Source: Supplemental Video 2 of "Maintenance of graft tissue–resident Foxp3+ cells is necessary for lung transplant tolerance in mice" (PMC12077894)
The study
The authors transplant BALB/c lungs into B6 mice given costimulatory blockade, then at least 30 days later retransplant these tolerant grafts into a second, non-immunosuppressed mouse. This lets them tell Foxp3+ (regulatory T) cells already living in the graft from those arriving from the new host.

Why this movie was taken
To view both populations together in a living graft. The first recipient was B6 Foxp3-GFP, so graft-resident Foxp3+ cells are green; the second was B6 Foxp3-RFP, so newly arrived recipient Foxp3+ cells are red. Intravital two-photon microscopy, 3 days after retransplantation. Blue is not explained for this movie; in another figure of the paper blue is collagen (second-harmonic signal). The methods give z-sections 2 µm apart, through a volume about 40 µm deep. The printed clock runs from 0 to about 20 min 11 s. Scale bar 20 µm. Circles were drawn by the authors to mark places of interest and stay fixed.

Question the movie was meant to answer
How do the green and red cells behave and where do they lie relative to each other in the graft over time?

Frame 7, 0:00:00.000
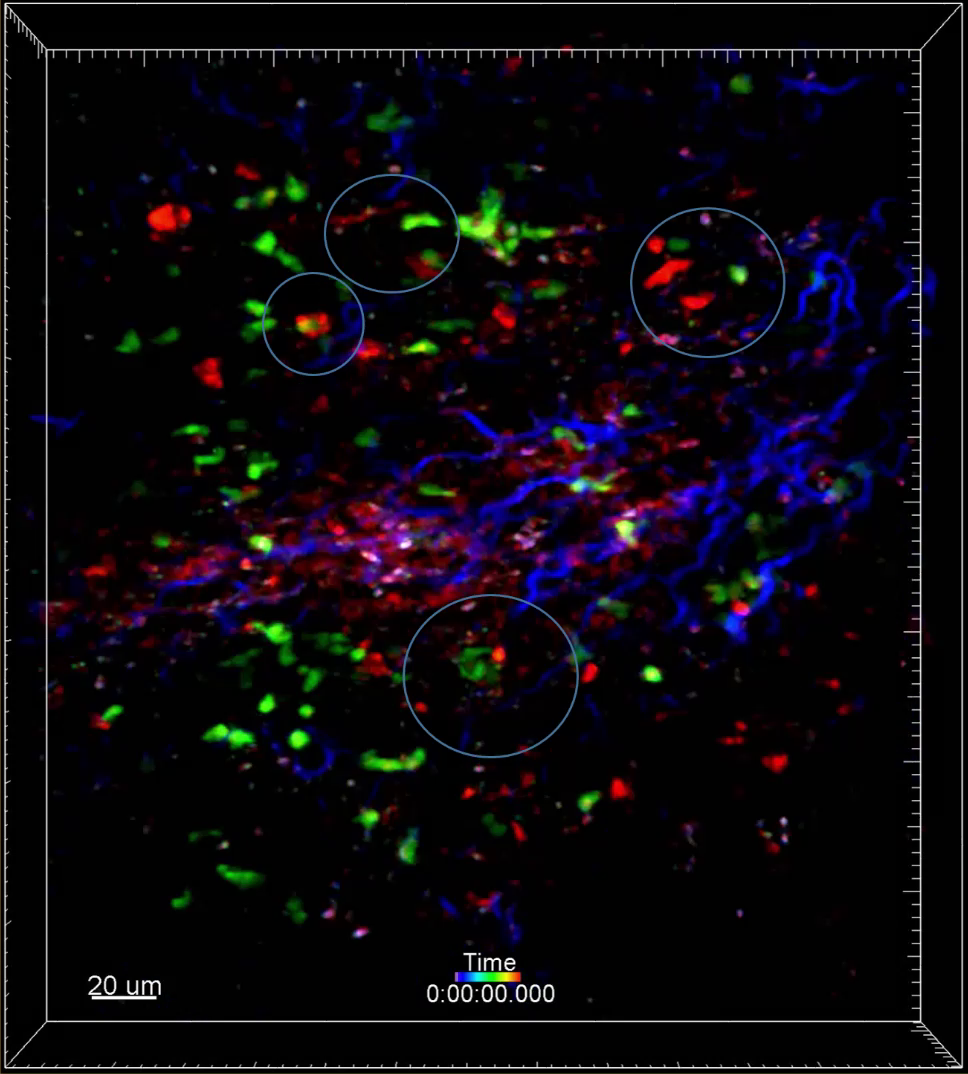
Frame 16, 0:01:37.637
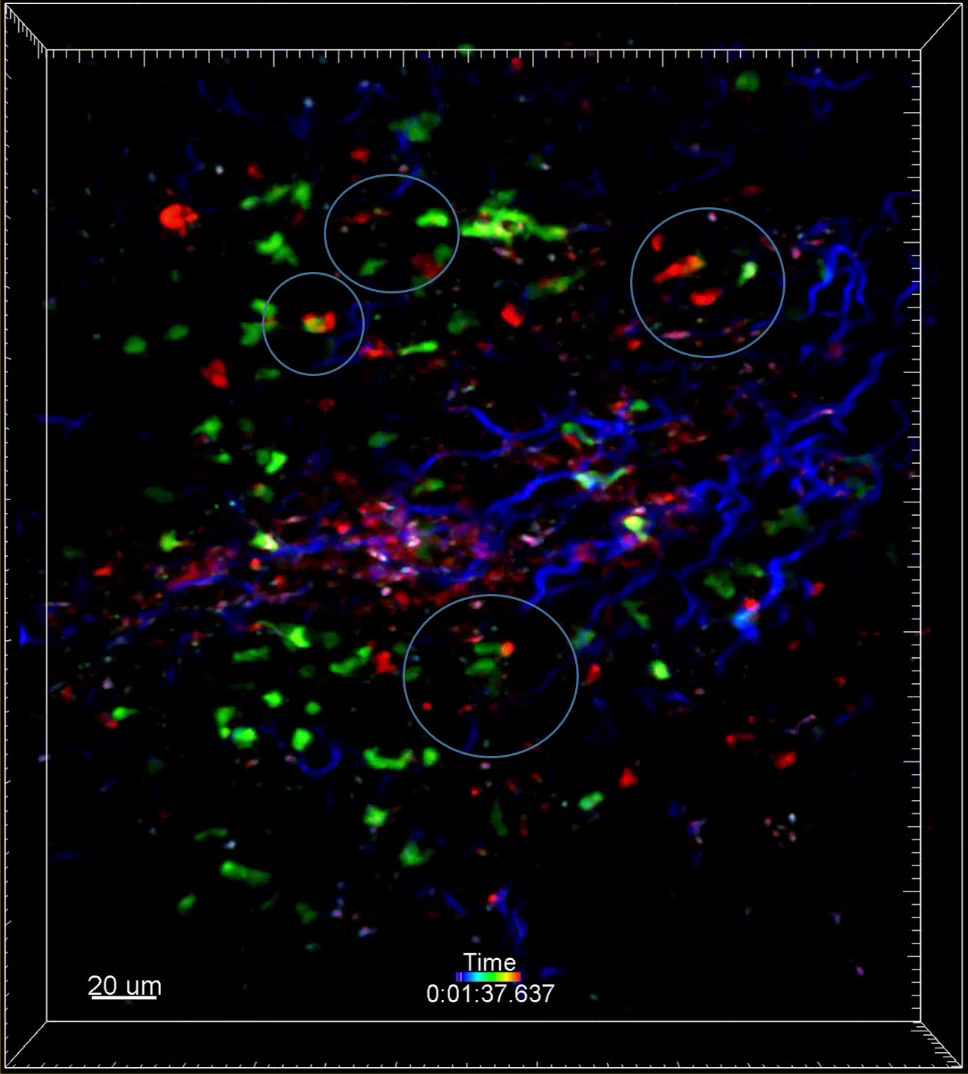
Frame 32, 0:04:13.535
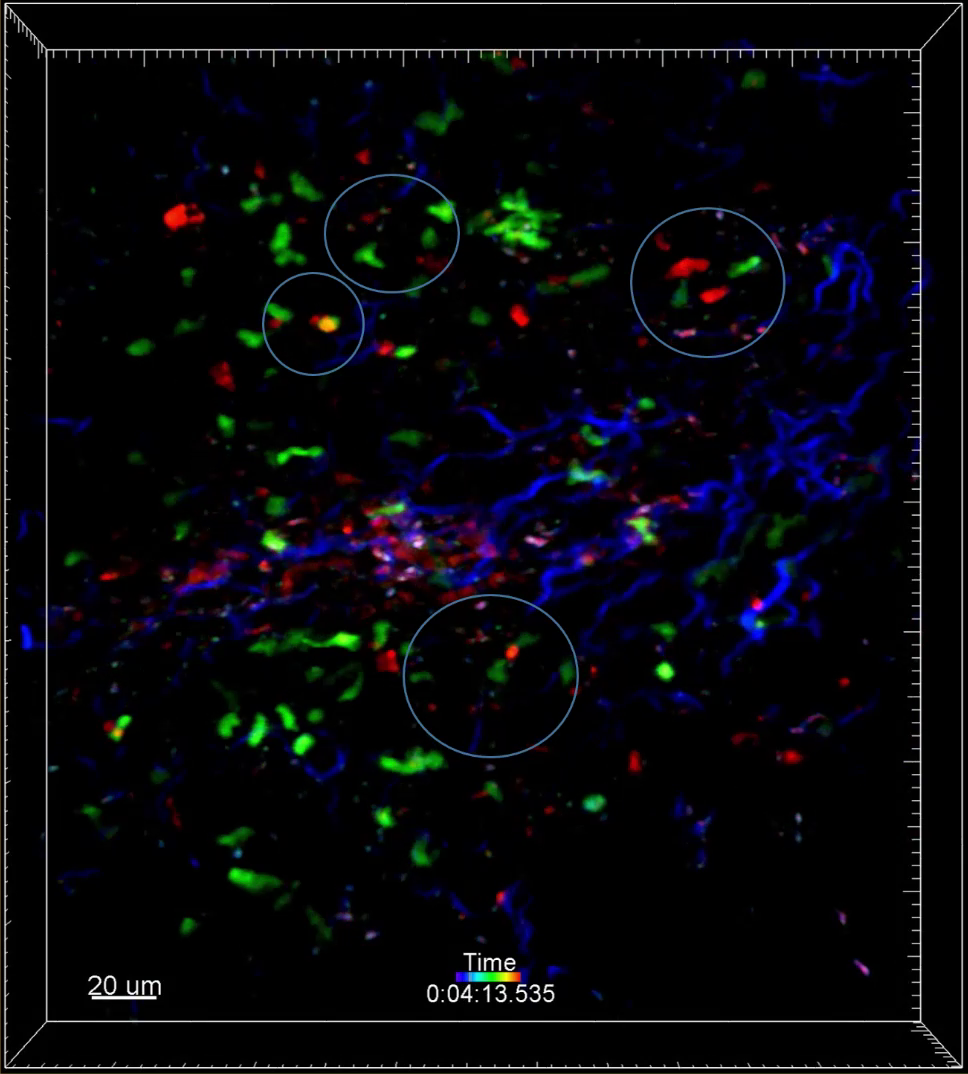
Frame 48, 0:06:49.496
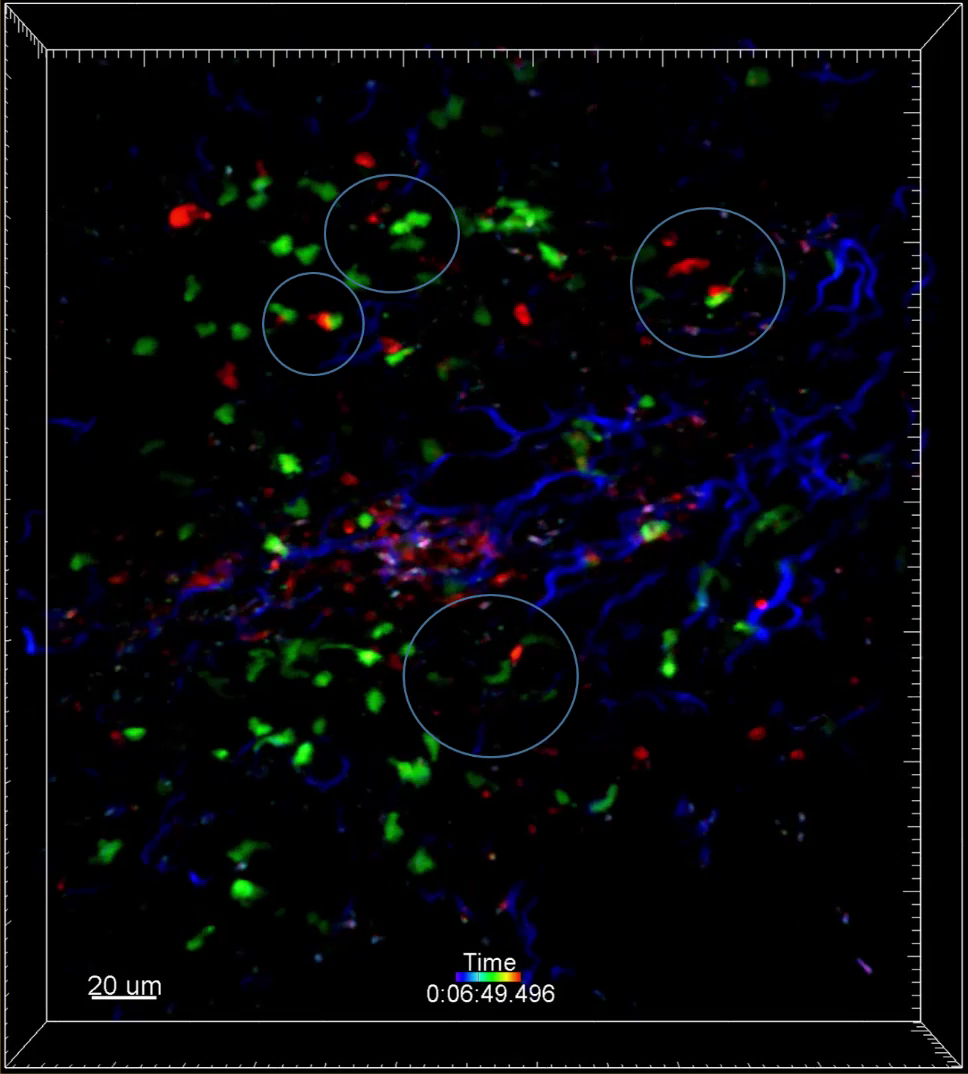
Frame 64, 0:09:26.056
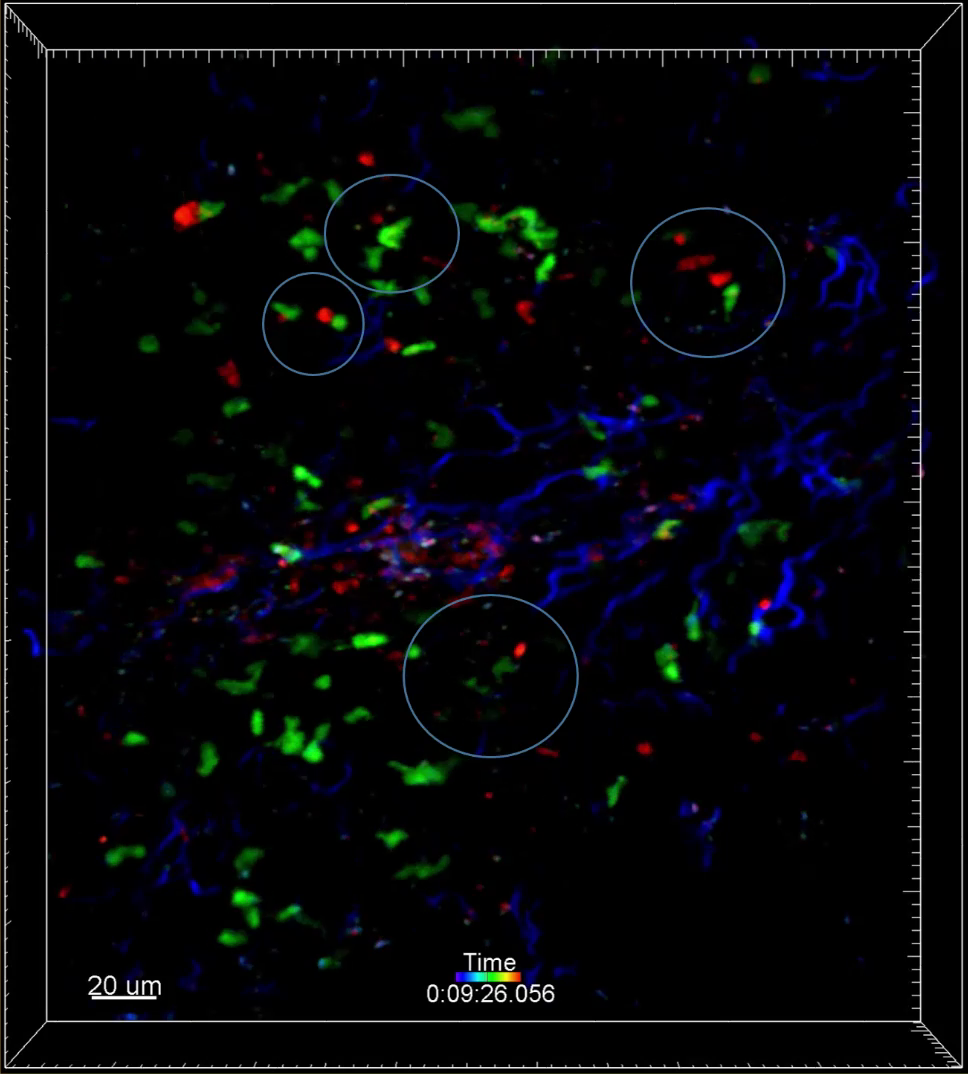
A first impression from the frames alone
Graft residents crawl while most newly arrived Foxp3+ cells stay almost in place. Seen: many GFP+ cells stretch, retract and change position. Compact RFP+ bodies, such as those in the rightmost circle and upper left, mostly stay put for minutes. The earlier tracking gave median drift-corrected displacements of 3.4 µm for residents and 1.1 µm for newcomers over about 156 s (97 and 34 tracks, one movie, projected). Known: antigen recognition or strong adhesion can arrest T cells. Inference: newcomers may be held by antigen-presenting cells or adhesion, may still be in vessels, or may include stationary autofluorescent objects. This reverses the simple expectation that settled cells are sessile and arrivals search.

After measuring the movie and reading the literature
Red newcomer cells barely move in one graft
In one living mouse lung graft, 30 of 40 tracked red newcomer-labelled bodies moved less than 2 µm in about two and a half minutes, against 34 of 110 green graft-resident regulatory T cells. In a sister movie most larger newcomers did move, so this is not shown to be a rule for newcomers.

First, what is missing. The cause needs vessel and antigen-presenting-cell labels, 3D tracks, blockade, and other grafts with residents labelled. None could be run. The one partial reporter swap went against a general rule: in Video 1, where day-3 newcomers carry GFP, 12 of 19 larger newcomer tracks moved more than 2 µm per 156 s and 8 moved 5 µm or more. Counting all 32 tracks, the median was 1.94 µm, so that movie is mixed.

In Video 2, green Foxp3+ cells had lived in the graft and red ones came from the new host. After removing repeated time points and correcting drift with blue, 30 of 40 red tracks moved less than 2 µm per 156 s, against 34 of 110 green and 88 of 96 static blue ones. Medians were 1.17, 2.94 and 0.77 µm. Outside the red haze and matched for size, it was 11 of 14 red against 22 of 54 green. Without any linking, 93-97% of red but 42-49% of green bodies looked the same in the same place after 156 s. The difference is there in early tracks and returns after the depth shift.

Some measurements weaken it. Ten of 40 red tracks moved 2 µm or more, and one body travelled 13 µm. A wider linking gate lowers the still share of red to 64%; frame-to-frame steps differ little. After the depth shift red is no slower or faster than the blue floor. Red fades 3.4-fold, so dim fast cells may be lost.

So the red-green contrast in this field is seen; its cause is not. Held newcomer Tregs are likeliest (about 45%). Stationary red phagocytes are the main rival (about 30%), since red vessel dyes are in the Methods and the largest body is big. In Video 3 newcomer-coloured objects hardly move (n=47), but many are fragments, and by persistence they do not differ from B cells. Neither sister movie labels residents, so the contrast cannot be retested.

The paper's Figure 3, text passages and supplement text report contacts and transcriptomes, not motility. The nearest opened work, rejecting islet grafts, found motile Tregs that stay in contact with CD11c+ cells (PMC9462475). Six searches found no side-by-side motility of resident and newcomer Foxp3+ cells in a graft; that contrast, in one field, is all that is left as new.

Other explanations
1. Many still red bodies are autofluorescent or dye-laden phagocytes, not Foxp3+ (about 30%; untested). For: the largest is 65 µm²; Methods lists red-emitting vessel dyes for this imaging, though not named for this movie. Against: pure red; some change outline or relocate; authors call them RFP+.
2. Newcomers still in vessels (about 10%; untested, no vessel label named). Against: at least one red body (right circle) stays touching a moving green cell from about 5 to 12 min, in projection only.
3. Detection bias towards bright, slow red cells (about 10% as sole cause). For: red fades 3.4-fold and detections fall from 111 to 26. Against: present in early-start tracks (p=0.02, n=14 red) and in the linking-free measure.
4. Drift, focus or splice artefact (under 3%): blue gives the floor and the difference returns after the shift.
5. Local position or photodamage rather than origin (unresolved, about 5%).

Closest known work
Nearest opened: PMC9462475 (passages), Tregs in rejecting islet allografts; Tregs had elevated motility yet spent most time in contact with CD11c+ cells. Same: Tregs imaged alive in an allograft, APC contact. Differs: islet, rejecting, no resident v newcomer comparison; its motile Tregs speak against general arrest. 
PMC12077894 (source, opened): same movie, contacts and transcriptomes, no motility. 
PMC12279370 (opening only): layilin regulates Treg motility and adhesion in skin. PMC4268825 and PMC10011523 (openings only): Tregs and effector motility in CNS; Foxp3-rich structures in lung grafts. 
Left as new: only the side-by-side motility contrast of resident and newcomer Foxp3+ cells in one tolerant graft.

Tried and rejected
Rigid drift correction replaced by an affine fit for the main interval, because regional blue drift differs; checks used rigid drift only. Raw red detections rejected as a cell count: haze and fragments. Bleaching, linking gate, size, haze and the depth shift tested: none removes the difference. Video 3 v its red B cells: newcomers slower by tracks (0.42 v 1.00 µm, all sizes, p=4e-9) but persistence does not differ (p=0.42). A check returned nothing and was rerun in parts. Contact-dependent slowing was not measured.

